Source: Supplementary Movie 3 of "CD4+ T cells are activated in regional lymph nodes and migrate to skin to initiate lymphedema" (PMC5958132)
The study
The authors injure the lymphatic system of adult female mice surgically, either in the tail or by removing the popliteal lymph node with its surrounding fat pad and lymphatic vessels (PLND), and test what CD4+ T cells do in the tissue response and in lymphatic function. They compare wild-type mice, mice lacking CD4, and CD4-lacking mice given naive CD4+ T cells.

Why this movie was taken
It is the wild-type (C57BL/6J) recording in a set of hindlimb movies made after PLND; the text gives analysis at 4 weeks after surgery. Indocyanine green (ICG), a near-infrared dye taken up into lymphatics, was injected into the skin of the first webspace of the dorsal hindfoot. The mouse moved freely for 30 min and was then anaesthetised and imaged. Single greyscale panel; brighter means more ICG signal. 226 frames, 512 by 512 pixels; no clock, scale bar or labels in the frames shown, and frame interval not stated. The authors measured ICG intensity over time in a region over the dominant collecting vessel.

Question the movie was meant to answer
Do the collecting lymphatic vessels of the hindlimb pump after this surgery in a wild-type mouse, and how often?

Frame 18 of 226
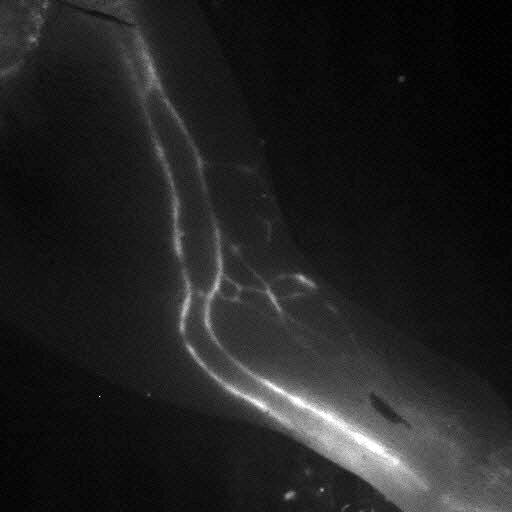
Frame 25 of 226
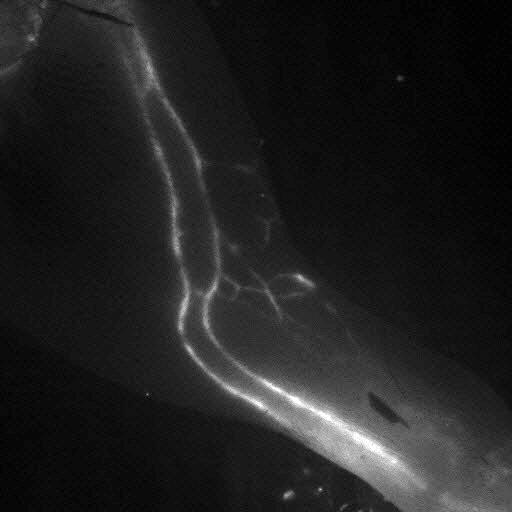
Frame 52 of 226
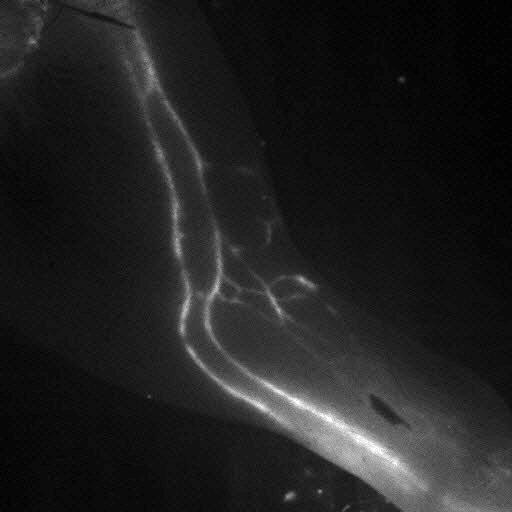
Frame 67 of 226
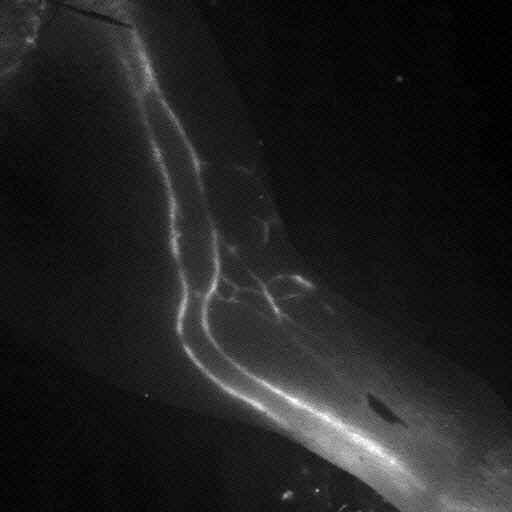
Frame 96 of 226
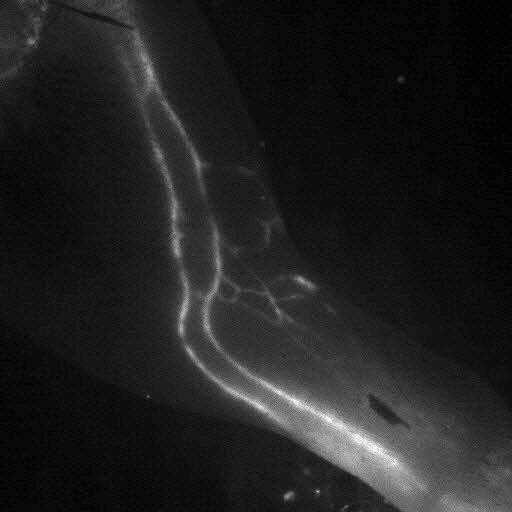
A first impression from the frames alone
Contraction and transport come apart: the branch still beats hard late, but its lymph hardly moves. The notes time dim slugs from the loop to near the convergence at 4-5 frames early, about 14 after frame 79, 18 after frame 98 and 28 after frame 114. The branch nevertheless gives some of its deepest beats at frames 164, 169 and 172 (a third to a half of its signal), when the collector dims only about 10% and the dilute lymph lingers. Beat count or amplitude would therefore misreport lymph flow here. Inference: less inflow from the foot, more downstream resistance, reflux between beats, or smaller ejected volume. The sheets are too sparse to re-time the slugs, so this rests on the frame-by-frame notes.

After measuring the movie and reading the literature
Side branch keeps beating while main flow slows
In one injured mouse leg, a small lymph vessel kept squeezing pale lymph into a larger vessel about as deeply as before, yet by the middle of the recording the larger vessel carried that lymph several times more slowly, so counting or sizing squeezes would not have shown the slowdown.

What could not be shown comes first. The first reader's strongest example, that lymph ejected by the deep beats at frames 164, 169 and 172 hardly moves, is not secured: of six beats after frame 140, four fit slow carriage and two fit fast, with tiny margins, and the late window correlation stays below its null. The cause of slowing was not tested at all. This is one animal.

What is seen is still clear. An oblique side branch meets the inner collector near the ankle. In 19 of 21 branch beats a dim slug appears at the junction (chance about 5), and in 0 of 21 upstream. Slugs run only up the leg. Collector width in the slug hardly changes (median ratio 1.008 over 21 events) while signal falls, so this is probably dye-poor lymph from the branch and not a squeeze of the collector.

These slugs act as flow tracers, and they slow. All 9 beats to frame 64 fit carriage of at least 30 px per frame better than 3-12; all 6 beats at frames 79-113 fit the reverse. The dip at the entrance halves in 1 frame in 8 of 8 beats to frame 40, but takes 3-4 frames in 5 of 5 measurable beats at 79-113. Transit to near the convergence goes from 5 frames to 8, 19 and 30, in line with the reader's notes. Beat depth did not fall in step: 0.36-0.45 at frames 25 and 34, 0.34-0.41 at 86-108, and 0.40-0.52 at 164-172. In ten events speed followed time (rho -0.92) more than depth (rho 0.45, p 0.20), though over all 17 beats neither reached significance.

The reading needs narrowing. Beating vessel and carrying vessel are different, so contraction and transport do not part within one pump. Slugs also keep moving in branch silence, including about 3 px per frame after frame 172, so lymph slows but does not stop. Less push from the injected foot, more downstream resistance, or anaesthesia could each explain it; fading foot signal cannot separate these from bleaching.

The paper measures packet frequency in one region; Figs 1, 6 and 8 and the supplement show no speed, tributary or drift within a recording. Three other movies have no travelling slugs. The nearest paper opened reports packet velocity falling after injection in rat tail. What remains new is a single clear example where a region near a junction would count a tributary's beats while collector flow falls.

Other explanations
1. Slowing contraction wave in the collector: unchanged width, dips that persist and broaden, nothing starting upstream. 4%.
2. Only contrast lost, speed constant: rejected for frames 79-113 (6 of 6 slow). For frames 146-172 it cannot be excluded (2 of 6 fit fast; stacks at most 0.031). 5% for the whole finding, 30% for the last train alone.
3. Higher downstream resistance or fuller downstream vessels as the cause of slowing: untested; the outer collector carries no slug to compare. 25%.
4. Deeper anaesthesia or cooling lowering lymph formation: untested; not recorded in what I read. 20%.
5. Smaller net ejection or reflux: could explain weaker late dips, but would not by itself slow carriage between beats. Ejected volume could not be measured: deficit integrals were within noise (quiet-frame SD 3.2). Dye-richer connecting vessels (about 19 to 25 net) would also weaken dips. Possible contributor.
6. Changed frame interval: unlikely, since deep beats last 1 frame early and late. 2%.

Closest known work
Nearest: PMC3744037 (passages opened), rat tail NIR imaging. Packet velocity and frequency are higher soon after ICG injection than at steady state in the dominant vessel, over about 2-5 min, attributed to the bolus. Same: transport falls with time in one collector. Differs: rat tail, no node removal, minutes and not 30 min after injection, frequency falls too.
PMC4932526 (passages opened): Doppler OCT of mouse hindlimb lymph flow; says one lymphangion's contraction and flow intervals may not agree, and tracer injection may raise velocity. Differs: no junction or slug.
PMC4149501 (passages opened): contraction frequency and drainage after mouse popliteal node removal. Differs: no carriage speed against beats in the passages read.
PMC5935665 and PMC7763507: abstract openings only.
Left as new: tributary beats supplying visible dilution slugs that time falling flow in a non-beating collector, in one movie.

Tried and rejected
Automatic tracking merged slugs for 11 of 17 events. Deficit integrals as ejected volume: too noisy. Pooled slant-stack null was dominated by early slugs; the entry segment's early weak and all later events fall below it, so an epoch null was used. Window correlation: the peak lag lengthens with time, but most windows only touch their null and the last is below it at every spacing. Late half-decay times were uninformative after high-pass filtering. Lateral diversion of dye: those signals do not follow the slowing, though the upper link rises slightly late (16 to 21). Travelling slugs in other movies: none. Needed but not possible from the files: foot or downstream pressure, anaesthetic depth, frame interval, ejected volume.

